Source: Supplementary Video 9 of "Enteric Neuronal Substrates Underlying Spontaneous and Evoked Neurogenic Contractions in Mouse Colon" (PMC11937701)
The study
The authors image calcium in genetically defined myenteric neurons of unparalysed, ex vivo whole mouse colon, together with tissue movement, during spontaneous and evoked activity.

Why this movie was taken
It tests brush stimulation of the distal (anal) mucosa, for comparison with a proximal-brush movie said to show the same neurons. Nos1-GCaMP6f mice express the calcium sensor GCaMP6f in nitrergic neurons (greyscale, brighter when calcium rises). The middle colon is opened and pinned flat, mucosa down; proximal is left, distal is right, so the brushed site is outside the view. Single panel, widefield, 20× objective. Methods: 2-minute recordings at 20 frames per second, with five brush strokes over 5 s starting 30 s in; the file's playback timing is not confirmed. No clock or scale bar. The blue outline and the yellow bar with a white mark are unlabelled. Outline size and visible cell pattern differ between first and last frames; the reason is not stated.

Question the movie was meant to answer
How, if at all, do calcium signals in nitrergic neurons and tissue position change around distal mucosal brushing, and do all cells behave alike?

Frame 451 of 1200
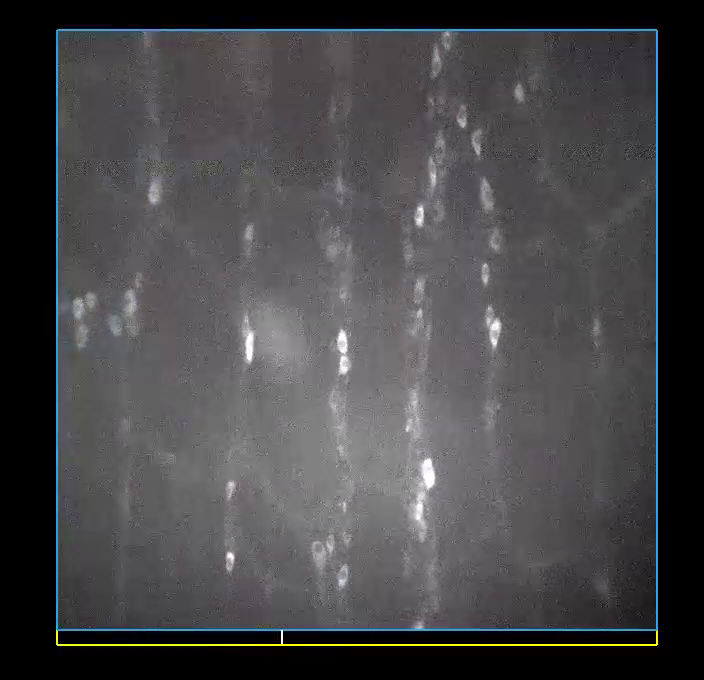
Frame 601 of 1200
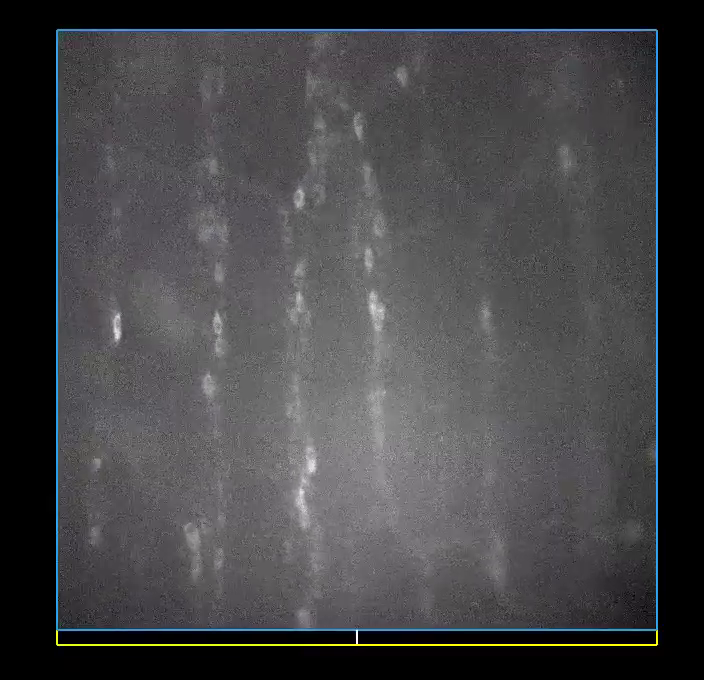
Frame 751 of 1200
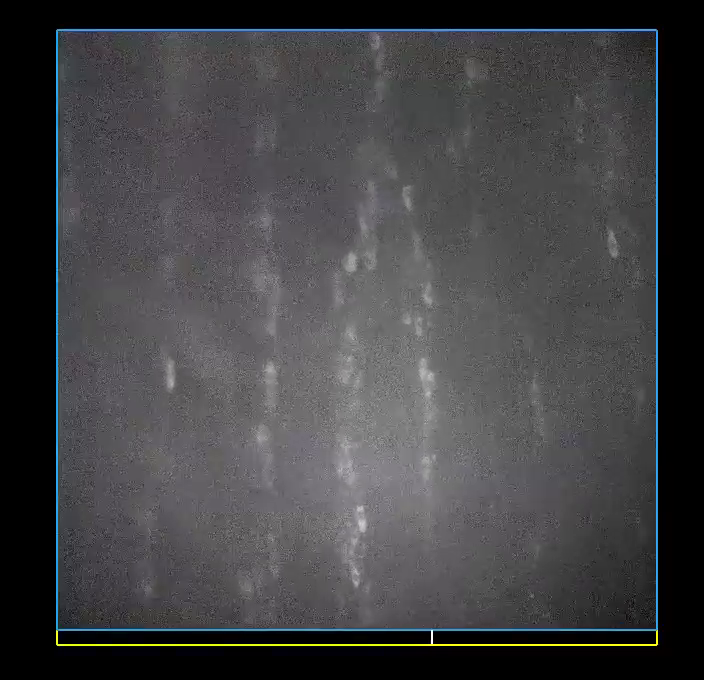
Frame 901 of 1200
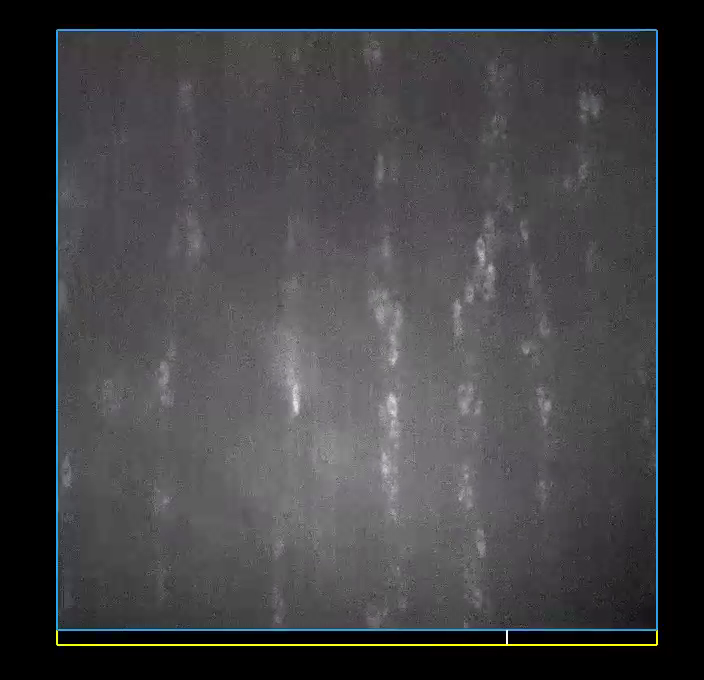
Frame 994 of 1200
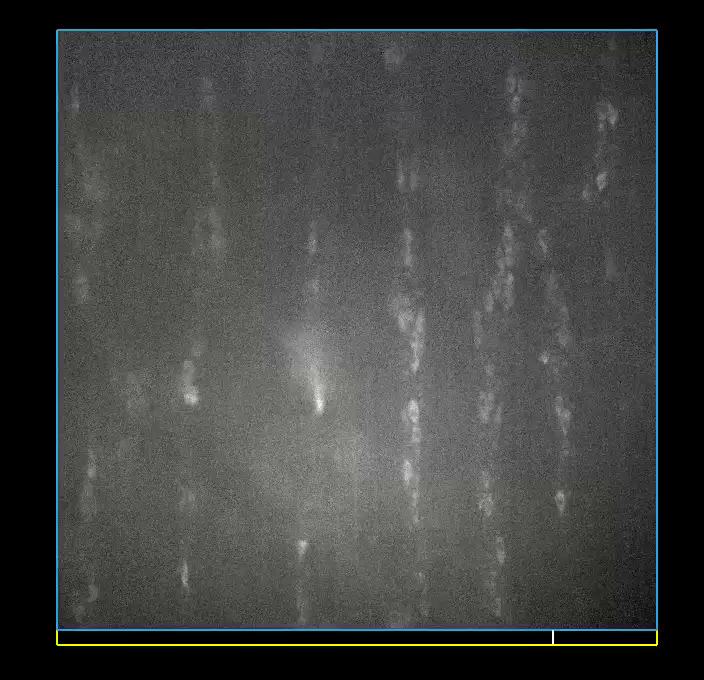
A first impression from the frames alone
A deeper glowing structure slides relative to the myenteric plexus during the oral pull and slips back during recoil. Seen: before the pull (frames 1-343) the glow lies on the proximal side of the bright neuron. By frame 411 it lies clearly on the distal side, and it stays there through 787. It realigns with the neuron around 821-856 and ends slightly proximal by 924-992. By eye on the contact sheets, the glow moves in the same direction as the neuron but only about half as far in the main pull. The offset at a similar neuron position also looks smaller on the return (about 821) than after the first rebound (about 445-479), which hints at hysteresis. Inference: the glow belongs to another layer, possibly a submucosal ganglion, mucosa or luminal material, and the plexus and muscle shear over it. If so, the file contains an unplanned readout of interlayer slip, which could load neurites crossing between layers. The notes treat this glow only as a nuisance. Tilting of the wall, or a glow partly fixed in the optics, could mimic it.

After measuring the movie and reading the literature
A blurred glow slides past colon nerve cells
In both recordings of one patch of mouse colon, a blurred bright patch moved less than the sharply focused nerve cells during a contraction, crossed them and came back by a different path, which suggests, but does not prove, that two layers of the gut wall slide over each other.

The wall of the colon is a stack of layers, and a contraction of the muscle need not carry every layer equally. The first reader saw a blurred bright patch change sides of a sharp neuron and proposed sliding between layers. What could decide this, a focus series or a marked inner layer, is not available, so depth and identity remain unknown.

The relative motion itself is real in 2 of 2 movies of this field. In the distal-brush movie the patch lay 21 display pixels proximal of the neuron before the pull and up to 88 pixels distal at its height; the neuron had moved 217 pixels and the patch 105. Flat-fielding, template trackers and tissue-locked artificial blobs support the track. In the proximal-brush movie the patch went from 36 pixels proximal to 57 distal of the same neuron, again supported by templates and injected blobs. Both are one preparation. I saw no suitable patch in four other movies.

The offset also depends on history. In the distal-brush movie it was 19-32 pixels larger on the second pull than on the final return at matched positions. In the proximal-brush movie it was 9-20 pixels larger on the pull at positions 80-160. This argues against a fixed optical ghost. Three results limit the claim. The first pull and rebound barely form a loop at most positions, and where they diverge they do so the other way. The patch followed by half only in the first cycle of one movie, and by about two thirds to three quarters in the other. The trackers disagree by up to 26 pixels early in the proximal-brush pull.

Rotation and stretch within the plane do not explain the offset. Tilt is unlikely during the long hold, when rows stayed as sharp as before, but sharpness fell at the peak, so tilt or defocus may add to the largest value.

The best explanation is a structure in another layer, probably beneath the plexus, past which the muscle shears. A submucosal ganglion, mucosa, luminal residue or serosal debris are all possible. Brightness follows the illumination, so no calcium response is claimed. Neurite loading is untested.

The source paper tracks single regions. Figure 2 already shows a looped path and incomplete return for one region, but I found no comparison of layers. The nearest study opened images a submucosal ganglion on another focal plane without measuring relative motion in the passages read. What remains new is a small measurement of a familiar kind of motion, with a practical warning: stabilising on the plexus leaves out-of-plane light moving across cells.

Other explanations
1. Fixed to camera or illumination (under 0.02): the glow moved more than 100 px, and flat-fielding left the path unchanged. Brightness follows estimated illumination (Spearman 0.93), so brightness is not independent evidence.
2. Ghost or other fixed optical relation (about 0.03): offset is not single-valued in neuron x. Fits linear in x, linear in x and y, and quadratic leave residual SDs of 12.6, 11.6 and 11.2 px.
3. In-plane rotation or stretch (under 0.05): mmc9 spacing 99-109 px and angle -5 to +8 degrees predict -31 to -18 px, leaving up to 118 px unexplained. mmc8 spacing 96-104 px predicts -42 to -27 px against measured -37 to +57.
4. Tilt of the whole wall (about 0.1 as main cause): spacing changed by about 10% or less, and rows stayed sharp through the 610-720 hold. Sharpness fell at the 391-399 peak, so a contribution to the largest offset stays open.
5. Structure above the plexus, such as serosal debris or fat (about 0.15): no depth data against it.
6. Scattered calcium signal from neurons (under 0.03): one blob of persistent shape, template r 0.71-1.0 at the listed frames.

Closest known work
Nearest opened: PMC4639702 (keyword passages), intact mouse colon with GCaMP3. Same: unparalysed whole wall, motion tracking, and a submucosal ganglion on another focal plane in the same field, with delayed calcium and tissue distortion. Different: the passages read do not measure motion of one layer against the other. Left as new: an in-movie measurement of that relative motion and its path dependence, for one structure.
PMC7712174 (keyword passages): review of colon mechanics; layers, wavy submucosal collagen, viscoelasticity, mucosal shearing. No live layer tracking in the passages read.
PMC528839 (abstract only): two-layer rat oesophagus mechanics.
Mucosa moving over muscle on loose submucosa is textbook knowledge. Ten searches gave no direct live measurement; they cover only titles and abstracts of open papers.

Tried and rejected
- Weak-blob injection failed: the tracker jumped to neighbouring features. Repeated with stronger blobs and the real glow attenuated, it passed. Those blobs were stronger than the faint real glow at 601-751.
- The first mmc8 track jumped to the middle row after frame 421 and was replaced.
- A second faint glow was captured by the middle row before frame 860; no conclusion.
- Lag model: residual SD only 12.6 to 9.5 px; no time constant claimed.
- Glow calcium: brightness follows illumination; none claimed.
- Row R0 was poorly tracked (r down to 0.34) and is not used.
- Claim that focus across the field rules out tilt: withdrawn for the peak frames.
- "Half as far" as a general rule: withdrawn.

